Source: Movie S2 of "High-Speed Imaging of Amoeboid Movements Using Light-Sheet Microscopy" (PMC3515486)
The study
The authors build a light-sheet microscope on the illumination optics of a conventional confocal laser scanning microscope (CLSM), and film freely moving Amoeba proteus in three dimensions with both types of instrument.

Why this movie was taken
It is the conventional CLSM recording, for comparison with the light-sheet movies. Living, untreated amoebae were stained for 10 min with the lipophilic dye DiI, washed, and left to move on a surface in KCM medium. The single greyscale channel is DiI, which labels the plasmalemma (the layered cell-surface membrane); the dye can also accumulate in bright clusters. Each frame is a maximum projection of a Z-stack, so different depths are overlaid. There is one panel and 30 frames. The printed clock runs from 0.00 to 15.66 sec, about 0.54 per frame. The unit is uncertain: the CLSM slice rate given in the paper (2.39 slices/s) implies a much longer time per full stack, so it may really be minutes. No scale bar is shown.

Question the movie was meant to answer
What do the shape and position of the amoebae look like from one time point to the next with a conventional confocal, and how well can individual protrusions be followed?

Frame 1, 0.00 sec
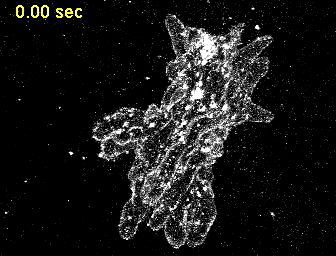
Amoeba proteus crawls by extending lobopodia, broad tubular pseudopods. From other work, an actomyosin cortex beneath the plasmalemma contracts and pressurises the fluid endoplasm, which streams into places where the cortex yields; it gels into new cortex near the advancing tip and liquefies again where the cell retracts. DiI shows only the membrane side of this: the plasmalemma, plus clusters that may be endocytosed dye or crumpled surface. Cortex and streaming are unlabelled and must be inferred from shape. The recording tests how well a conventional confocal can follow individual protrusions as this shape changes.

The amoeba is now strongly polypodial, with no single leading pseudopod. Several blunt, parallel lobopodia project from one end and a short pair from the flank, the rounded form expected of pressure-filled protrusions. The opposite end carries tapered, pointed projections beside the largest DiI cluster; probably these are retracting or still-adherent pseudopods near a uroid-like rear, where membrane folds up, but one frame cannot give direction. Membrane lines running lengthwise through the body are probably ridges or margins of overlapping lobopodia, superimposed by the projection. That overlay also leaves open whether this is one amoeba or two in contact, and which tips touch the substrate.

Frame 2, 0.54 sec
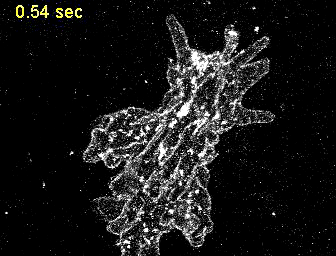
The amoeba is advancing toward the end with the blunt lobopodia, which settles the direction left open earlier. One front lobopodium now runs out of view, while a neighbour has shortened and the adjacent one has narrowed to a puckered tip. The flank pair has broadened into a lobed mass, with new blunt lobes between it and the front. Endoplasm is probably being redistributed among competing pseudopods.

At the rear, the pointed projections keep their tips almost in place while the membrane between them withdraws, leaving slender fingers. Probably the tips still adhere, or lag passively, while the contracting cortex squeezes endoplasm forward and drains their bases. The rear DiI cluster moves forward with this margin. The sharper lengthwise membrane lines fit folding as the trunk empties.

In other work A. proteus crawls at a few micrometres per second, so this much remodelling suggests the clock counts minutes. Some front lobes already cannot be matched confidently between stacks.

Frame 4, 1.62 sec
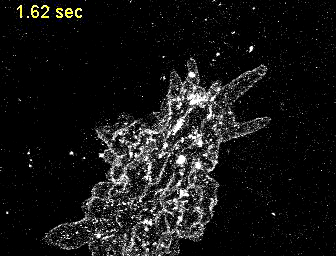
The amoeba keeps draining its rear into a broadening front. The rear margin and its DiI cluster advance steadily, and the cleft between the front lobopodia fills in. On one front flank a new lobopodium pushes out sideways, faster in the second half of the interval; probably pressurised endoplasm found a locally yielding cortex there. The older lobed mass behind it shrinks and puckers into small, partly pointed lobes, as expected if its endoplasm is being withdrawn and leaves surplus membrane.

The rear pseudopods now behave differently from one another. Two keep their tips in place, so one looks longer only because the body withdraws from it, and the other narrows to a point. The remaining long ones shorten to stubs, mostly late in the interval. This refines the earlier note: tip retention is not general. Perhaps the persistent tips still adhere while the others have detached, but the projection cannot show substrate contact.

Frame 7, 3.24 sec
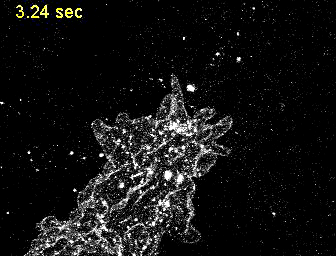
The amoeba is turning: membrane folds in its trunk align with a new axis, toward the flank where the lateral lobopodium formed. That lobopodium first narrows, its tip gaining a little while the margin beside it catches up, then becomes indistinguishable within a broad advancing front. The opposite front flank withdraws, leaving one blunt lobe in place, as expected if endoplasm is diverted to the new side.

At the rear, the two long pseudopods hold their tips at first, then shorten, most abruptly in the last step, so their retention was temporary. Only a spike keeps its tip throughout, perhaps by adhesion. Beside it, a retracting stub leaves a DiI cluster outside the cell; this may be shed membrane or an attached dye aggregate.

The rear cluster gains on two bright spots ahead of it, which also converge, consistent with rear contraction unless they are internal vesicles. A bright streak apparently overtakes them early, possibly endocytosed dye carried in streaming endoplasm, but its identity between stacks is uncertain.

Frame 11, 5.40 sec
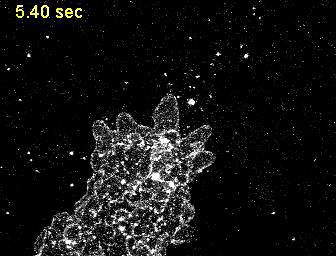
The amoeba keeps gathering its rear, but the turn no longer gains ground: the visible front edge on the new side draws back slightly. The front leaves the view, so progress elsewhere cannot be excluded. The last spike loses its hold almost at once and is absorbed into the blunt pseudopod beside it, which keeps its tip as the body withdraws. The neighbouring rear pseudopods reduce to two rounded ones. On the opposite flank the concave margin swells over a stationary dye spot, probably as displaced endoplasm fills it.

The shed-looking DiI cluster moves the same way as the retreating rear, then slows, while several spots outside the cell stay put. It could be loosely tethered, but another loose speck nearby shifts sideways on its own, so drift fits as well.

The rear cluster still closes on the two bright spots, but these now separate and end up joined to membrane creases, suggesting surface folds rather than free vesicles. The lengthwise folds give way, mostly in the last step, to a fine network, perhaps because trunk tension relaxes and the surface crumples in all directions.

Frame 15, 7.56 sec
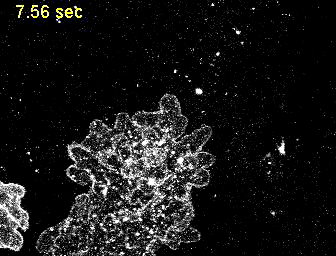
The amoeba is losing its single front-rear axis: it stops draining its former rear and inflates new lobes around that end. On the flank facing a newly arrived second amoeba, a straight margin begins to bulge midway through the interval, grows fast into one broad lobopodium, then splits into two blunt lobes. Probably the cortex yielded locally and endoplasm flowed in, with the middle stiffening later. A third blunt lobe joins the rear pair on the opposite flank. The blunt rear pseudopod keeps its tip while its base widens and buds shoulder lobes, so it is refilling. The rear DiI cluster meanwhile breaks up into diffuse specks, as expected if folded membrane is unfolding to cover the lobes.

One of the two bright spots moves toward the former rear, consistent with reversed flow, although it could be surface membrane.

The external DiI cluster now drifts slowly away from a rear that holds still, so tethering looks unlikely. A separate bright body with a faint companion cloud appears off the opposite flank at 7.02 and travels more than ten times as far per stack, so it is swimming or swept along. The second amoeba, more brightly labelled, advances and becomes lobed; nothing here shows that either cell responds to the other.

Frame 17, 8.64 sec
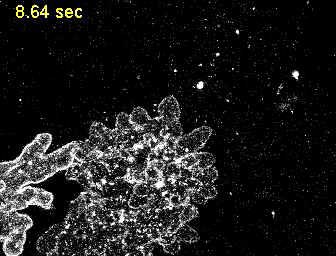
The second amoeba is concentrating its advance in one lobopodium. It first extends three; the lowest reaches the first amoeba's edge, then draws back and buckles into lobes. Meanwhile the uppermost forks, and one branch lengthens rapidly to the neighbour's flank. Withdrawal after touching could be a contact response, but competition for endoplasm explains it equally well, and the winning branch also meets that neighbour. The projection cannot separate touching from overlap. The brighter DiI outline stops at the meeting point, giving no sign of membrane mixing.

The first amoeba becomes a rosette: short lobes round out on the opposite flank, filling its notch, while the established lobes mostly hold position. With no dominant outlet, internal pressure probably inflates many weak sites without moving the body. New ring-like membrane profiles may be upward lobes seen end-on, or vacuoles.

The fast bright body and its faint cloud run on past the opposite flank, then slow. The external cluster beside the former rear covers less than a tenth of that distance in a different direction, so the two are unrelated: the cluster is probably drifting, while the fast body may be a small swimming organism or be attached to one.

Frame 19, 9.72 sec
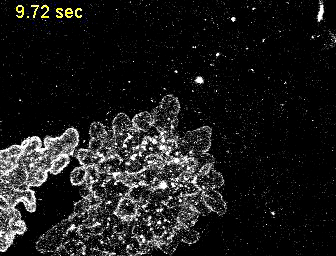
The second amoeba loses its dominant lobopodium's advance just after meeting its neighbour. The winning branch stops gaining ground and bends away, opening a clear gap, while its fork partner shrinks to a stub and rounded lobes bud along both sides. The separation argues against membrane fusion. Contact may have triggered this, but the hooked lobopodium behind, which touches nothing, also shortens, so endoplasmic pressure is probably being spread over many sites cell-wide, much as in the first amoeba's rosette. In other work a sudden rise in light halts A. proteus within seconds, yet streaming resumes after about 15 s even if the light stays on [PMC12873120]; the scanning laser, in use since the first stack, is therefore a weak explanation unless each stack acts as a new stimulus.

The first amoeba still reshapes without travelling. Two round lobes sharpen on the facing flank as the margin below recedes; on the opposite side, a tapered lobopodium keeps its reach but widens into a blunt one, probably refilling, while a lower lobe extends.

The fast bright body speeds up again and reaches the edge of the view, its cloud keeping a nearly constant distance but changing side. That fits a motile organism better than drift. The external cluster near the former rear barely moves.

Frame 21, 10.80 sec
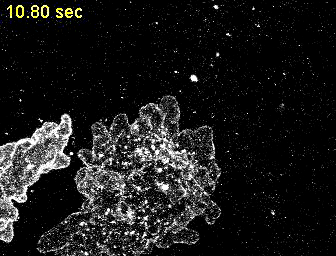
The second amoeba has gone from stalling to withdrawing. Its terminal lobes first merge into a blunt, knobbly front, then that front draws back, leaving one narrow knob pointing away from the neighbour and a pointed lower corner. The hooked lobopodium shrinks to a stub and the margin behind it also retreats, so the whole visible facing side is probably losing endoplasm, with fewer lobes and concave edges between them. Because parts that met nothing retreat too, contact alone is a weak explanation. A bright DiI speck in the widening gap sits exactly where one lay before either cell covered that spot, so the withdrawal uncovers an old aggregate stuck to the surface; it is not membrane shed where the cells met.

The first amoeba still remodels in place. A small round facing lobe swells into a broad one while its neighbour tapers, and the lobopodium below keeps its tip as a notch defines its base. Lobes on the opposite flank shrink unevenly: a long lower one gains a little, then draws back on a narrow neck, and the lowest keeps its tip, looking longer only because the margin beside it recedes. The ring-like profile and transverse folds disappear late, so they were transient structures; upward lobes or vacuoles remain possible.

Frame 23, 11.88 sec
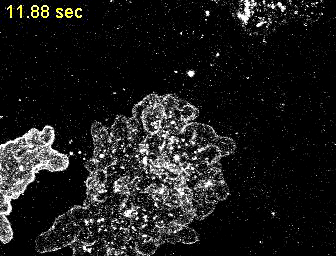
The first amoeba's rosette is becoming lopsided: it probably moves endoplasm out of the flank facing its neighbour and into the opposite one. The small and broad facing lobes shrink into a puckered margin. On the opposite flank, a squared lobe first rounds up, then buds a new blunt lobe outward. The nearby short lobes merge into a fuller edge, as expected where the cortex yields. The two neighbouring end lobes become a broad dome containing a new closed profile; overlapping lobes explain it easily, though a vacuole is possible. Only the long lobopodium below still keeps its reach toward the neighbour.

The second amoeba keeps withdrawing, but its pointed lower corner holds its tip and rounds into a short lobopodium, so the gap widens from both sides. Beside the old surface-bound speck in the gap, another DiI speck, not seen there before, lies where the first amoeba's small lobe ended; it may be residue left by its tip or loose debris. Contact avoidance remains unproven.

A granular, outline-free DiI mass also arrives, either part of another amoeba or debris.

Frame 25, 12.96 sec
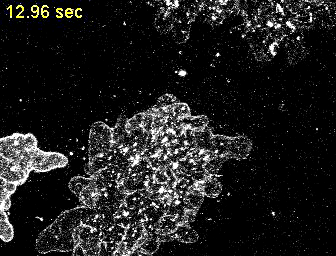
The first amoeba keeps switching outlets rather than committing to one, so the earlier impression that it was shifting endoplasm away from its neighbour held only briefly. The bud on the opposite flank shoots out as a tapered lobopodium, then stops gaining and broadens into a blunt one, while the margin below it withdraws late. Meanwhile the puckered facing flank refills: a round lobe swells steadily and a narrow one beyond it widens late, probably as rising pressure smooths slack membrane. The domed end flattens and its closed profile vanishes, which favours overlapping lobes over a lasting vacuole.

The second amoeba's front corner keeps its tip as the knob beside it is absorbed and the margin recedes, leaving a tapered finger. Its tip may be anchored.

The granular mass advances with blunt lobes, at least one now faintly outlined, making a third, differently labelled amoeba likelier than debris; possibly there are two.

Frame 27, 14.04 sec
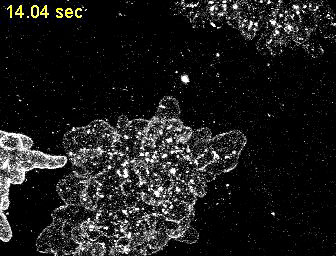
The first amoeba now swells toward its neighbour, which further weakens contact avoidance. The tall facing lobe broadens sideways, mostly late, until it meets the second amoeba's finger in projection. The round lobe below surges early, then stops gaining and widens. The long lobopodium keeps its tip but buds a shoulder late. Probably endoplasm is entering several yielding cortical sites on that flank. The opposite tapered lobopodium pulls back slightly, then fills into a broad paddle angled toward the former rear, while a smaller lobe below it shrinks. The dome's small cap only looks like a growing lobopodium: its tip holds while the margin around its base withdraws.

The second amoeba still retreats behind a nearly stationary finger tip, so the first amoeba closed this gap.

The granular mass shows more rounded, outlined lobes, confirming that it is amoeboid. Its parts now look continuous, favouring one cell, though overlap remains possible. Its lobes nearest the first amoeba mostly withdraw, while an outer one rounds up.

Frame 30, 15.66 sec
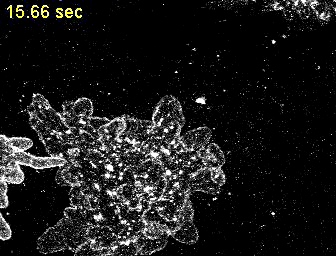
The first amoeba now commits much of its outflow to the flank facing its neighbour. The tall facing lobe pushes past the stationary finger tip, splits in two midway, and one branch lengthens fast into a tapered lobopodium while the other rounds up. Growth alongside the finger at first argues against avoidance, but both branches then rise toward the former rear, and the tapered one opens a gap from the second amoeba's front. That turn could be a contact response or just where the cortex yielded. Endoplasm probably comes from several sites: the opposite paddle pulls back, leaving a narrow horn that is absorbed, and the round facing lobe shrinks. Late on, a small lobe swells just below the finger. The long lobopodium below keeps its tip but loses its shoulder. The dome's cap, previously shaped by withdrawal at its base, now refills sideways with little gain in length.

The second amoeba's finger thins but stays put, perhaps anchored. The granular amoeba withdraws almost out of view.

The external DiI cluster that lay near the early rear moves back toward the first amoeba while another spot stays fixed, as drifting debris would. Large lobopodia remain traceable, but this forking falls near the limit of the stack interval.

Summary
*Amoeba proteus* moves by sharing one pressurised endoplasm among competing lobopodia. In other work, actomyosin cortex supplies the pressure; here DiI shows only the plasmalemma, so cortex and flow are inferred. From 0.00 to 3.24 the first amoeba had an axis: its rear drew in, rear pseudopods shortened or held their tips, blunt lobes advanced, and the trunk turned toward a new lateral lobopodium. By 5.40 the visible front had stalled, and by 7.56 the former rear was inflating lobes. At 8.64 the cell was a rosette, which then kept swapping outlets with little net travel. A second amoeba entered by 6.48, reached its neighbour in projection between 8.10 and 8.64, stalled by 9.72 and then mostly withdrew, leaving a narrow finger. A third, granular amoeba came partly into view from 11.88 and was almost gone by 15.66. By then the first amoeba had pushed a lobe past that finger, which argues against simple avoidance, although the lobe's branches then turned away.

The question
The movie answers it partly. The amoebae are polypodial, with blunt lobopodia where they extend and often tapered ones where they withdraw. The first amoeba visibly shifts its rear between 0.00 and 3.24, then remodels almost in place from 8.64 to 15.66. Broad or slow lobopodia can be followed individually: the long one below the facing flank keeps its reach from 8.64 to 15.66. Short front lobes at 0.54, rosette lobes at 8.64 and the fork before 15.66 change nearly too much between stacks to match with confidence. Light-sheet recordings from the study print 0.083 or 0.036 per frame against 0.54 here, so if the units agree they sample such lobes about 6 to 15 times as often. Projection hides height, substrate contact and cell-cell contact, cells leave the view, and the doubtful clock and missing scale prevent speed measurements.

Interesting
First, the first amoeba lost polarity and formed a rosette (5.40 to 8.64), and the second also stalled and withdrew. Spontaneous reorientation and contact are possible causes. Light halts this species within seconds, but streaming resumes even if the light stays on [PMC12873120], so the laser is a weaker candidate unless each stack is a new stimulus. The change is clear, its cause uncertain. Varying laser dose and filming unstained cells in dim transmitted light would test it.

Second, the rear DiI cluster dispersed into specks as new lobes inflated there (7.56). Folded plasmalemma may serve as a surface reserve, as in the older model of rear wrinkles that unfold during extension [PMC9986612], but endocytosed dye is an alternative. Confidence is low to moderate. Applying an impermeant DiI quencher would separate surface from internal dye, and electron microscopy could measure folding.

Third, some pseudopods kept their tips while the body behind them withdrew, as in the early rear spike and the second amoeba's finger (12.96 to 15.66). Local adhesion could set which pseudopods persist, but passive lag is possible. One retracting rear pseudopod left a DiI spot by 1.62 that stayed fixed until at least 14.58, as residue stuck to the surface would. In a light-sheet recording from the study, a tapered pseudopod that had held its tip later refilled and advanced, so a held tip may also become an outlet. The tip retention is clear, adhesion a guess. Interference reflection microscopy on surfaces of differing adhesiveness would test it.

